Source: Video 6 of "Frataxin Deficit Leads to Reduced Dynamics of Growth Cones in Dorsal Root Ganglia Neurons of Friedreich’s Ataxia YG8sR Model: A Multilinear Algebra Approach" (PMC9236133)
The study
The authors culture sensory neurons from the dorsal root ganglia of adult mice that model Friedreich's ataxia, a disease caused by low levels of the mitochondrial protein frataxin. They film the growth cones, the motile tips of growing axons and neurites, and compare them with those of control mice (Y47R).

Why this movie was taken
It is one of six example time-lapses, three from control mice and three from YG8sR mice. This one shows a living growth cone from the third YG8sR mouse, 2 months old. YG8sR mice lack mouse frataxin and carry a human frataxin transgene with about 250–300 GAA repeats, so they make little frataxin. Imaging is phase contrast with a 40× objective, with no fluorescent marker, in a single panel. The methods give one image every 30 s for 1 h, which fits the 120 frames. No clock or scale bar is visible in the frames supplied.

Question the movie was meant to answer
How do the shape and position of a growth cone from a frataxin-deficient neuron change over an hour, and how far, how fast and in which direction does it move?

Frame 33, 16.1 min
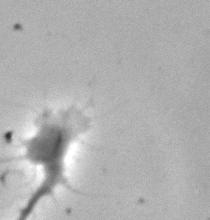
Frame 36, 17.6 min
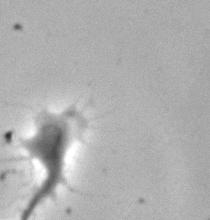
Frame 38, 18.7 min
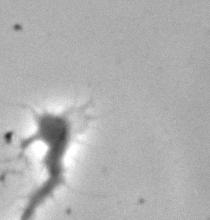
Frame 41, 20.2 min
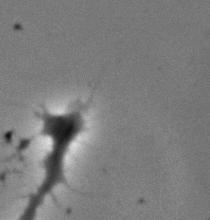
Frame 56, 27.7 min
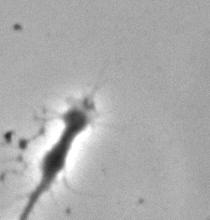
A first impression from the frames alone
Collapse of the spread margin coincides with the fastest forward jump of the cone body. Seen: by 18.7 min the front veil and the web of the lateral shoulder are gone, yet the thick cytoplasm darkens, rounds up and moves forward. A new front lobe appears by 20.2 min. Established: margin collapse usually accompanies pausing or retraction, and advance usually follows protrusion and engorgement. Inference: side and rear adhesions released stored tension, or a contraction pulse pulled the centre into already probed ground and reset polarity. It happens once here, so chance coincidence remains possible.

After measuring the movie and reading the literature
Growth cone lurches as one side pulls in
Once, in one frataxin-poor sensory neuron, the thick body of the growth cone slid forward into ground its thin front already covered while one side of the cone pulled in; the same pairing was not a rule in five other cells.

The test that the general claim needs, whether loss of spread area goes with forward speed in other cells, came out against it. Following cone-tip path length in all six movies, the correlation between side loss and speed was 0.0 in this movie and between -0.11 and 0.35 in the others. None of five other movies has its largest side loss in its fastest tenth of windows; 5 of their 25 largest losses do, with 2.5 expected by chance. The method does find the reported event, as this movie's largest loss at the 99th speed percentile. The tests of cause (myosin, calcium, adhesion, faster imaging) cannot be run here.

The single event is real. The cone's left shoulder thins through frames 36-37 and is gone at frame 38, leaving a tether and a static droplet. The front of the thick cytoplasm advances 17 px over frames 36-40, 4.25 px per frame against a median of 0.93. Roughly 200 px of thick area is lost and 200 gained between frames 36 and 38, the balance depending on threshold. Frame 37 is an illumination flicker, but frames on both sides are normal and fixed particles move less than half a pixel per frame.

Its description needs narrowing. The front did not collapse: the tip stays put and thick cytoplasm fills the veil's area. Only the left side is lost, and a right-hand web thins briefly. The jump is only narrowly the fastest. It also begins one frame before the abrupt clearance, although the side was already thinning.

I read it as engorgement, the known second step of growth-cone advance, occurring together with release or withdrawal of one side. This removes most of the paradox, since area was lost at the side while the area ahead was filled. Release as the cause is inference; a contraction pulse would look the same at 30 s, and chance coincidence is not excluded.

By eye, side arms withdraw in control Videos 2 and 3 and YG8sR Video 5. Where measurable, Video 2's gave ordinary speeds (44th-64th percentile) and Video 5's the 89th; Video 3's could not be measured. Nothing here bears on frataxin.

The source paper's text passages, Figures 1-4 and all supplements do not show the event. The nearest paper opened, PMC4624864, already shows loaded sides in DRG growth cones, and PMC4870373 slower growth of widely spread cones. What is left is one well-resolved coincidence, so interest is low.

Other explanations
1. Contraction pulse: side pulled in, cytoplasm pushed forward. For: advance precedes side clearance, body stays darker. Against: tip does not pull back. About 15%; not separable at 30 s.
2. Engorgement driven from behind, the side thinning as material leaves. For: the front has crept forward since about f20. Against: the gap opens in one interval with a tether left. About 12%.
3. Chance coincidence of two common events. For: no pairing rule in six movies. Against: near-equal area exchange in the same minute. About 12%. The earlier within-movie rho of 0.28 between gain and loss is dominated by this event and does not argue against chance.
4. Flicker, stage or focus artefact: about 1%. A real stage jump is caught elsewhere (Video 4 f93, 5.5 px).

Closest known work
NEAREST, PMC4624864 (passages opened): rat DRG growth cones; average traction strongest at the cone sides, directed inward to the neck, with fluctuating stress peaks. Same: cell type, and sides that carry load. Differs: the passages read do not tie side detachment to a forward jump. LEFT AS NEW: only a single unexplained timing coincidence.
PMC4870373 (passages opened): Aplysia; large spread cones pause, smaller ones grow faster, and some large cones retract part of the peripheral domain. Differs: hours and across cells, not one minute in one cone.
PMC4353455 (passages opened): rat sympathetic cones; strength and frequency of shape oscillation relate to growth rate averaged per movie, not instant by instant.
PMC5544698 (abstract beginning only): bulk forward movement of microtubules and neurite material.
PMC3911915 (abstract beginning only): growth of one branch often accompanies withdrawal of others.
Memory only: engorgement stages (Goldberg and Burmeister 1986); retraction-induced spreading in fibroblasts.

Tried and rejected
First thick-front tracker lost the cone once it separated from the varicosity, replaced in a check. Texture-based veil area was noisy; fixed windows used. Gain/loss rank correlations at lag 0 (0.28, -0.29, 0.36, 0.56, 0.16, 0.30) are affected by flicker, stage jumps, extra neurites and cones leaving the field, so they are not used as support. The path-length test excludes flicker, shift and tracking-failure windows (16-51 per movie), so Video 3 f72-74 could not be tested; Video 2 f29-31 gave ordinary speeds (44th-64th percentile) and Video 5 f67 the 89th. The 10% cut was chosen after seeing the main event. No scale in the movie, so no physical speeds.

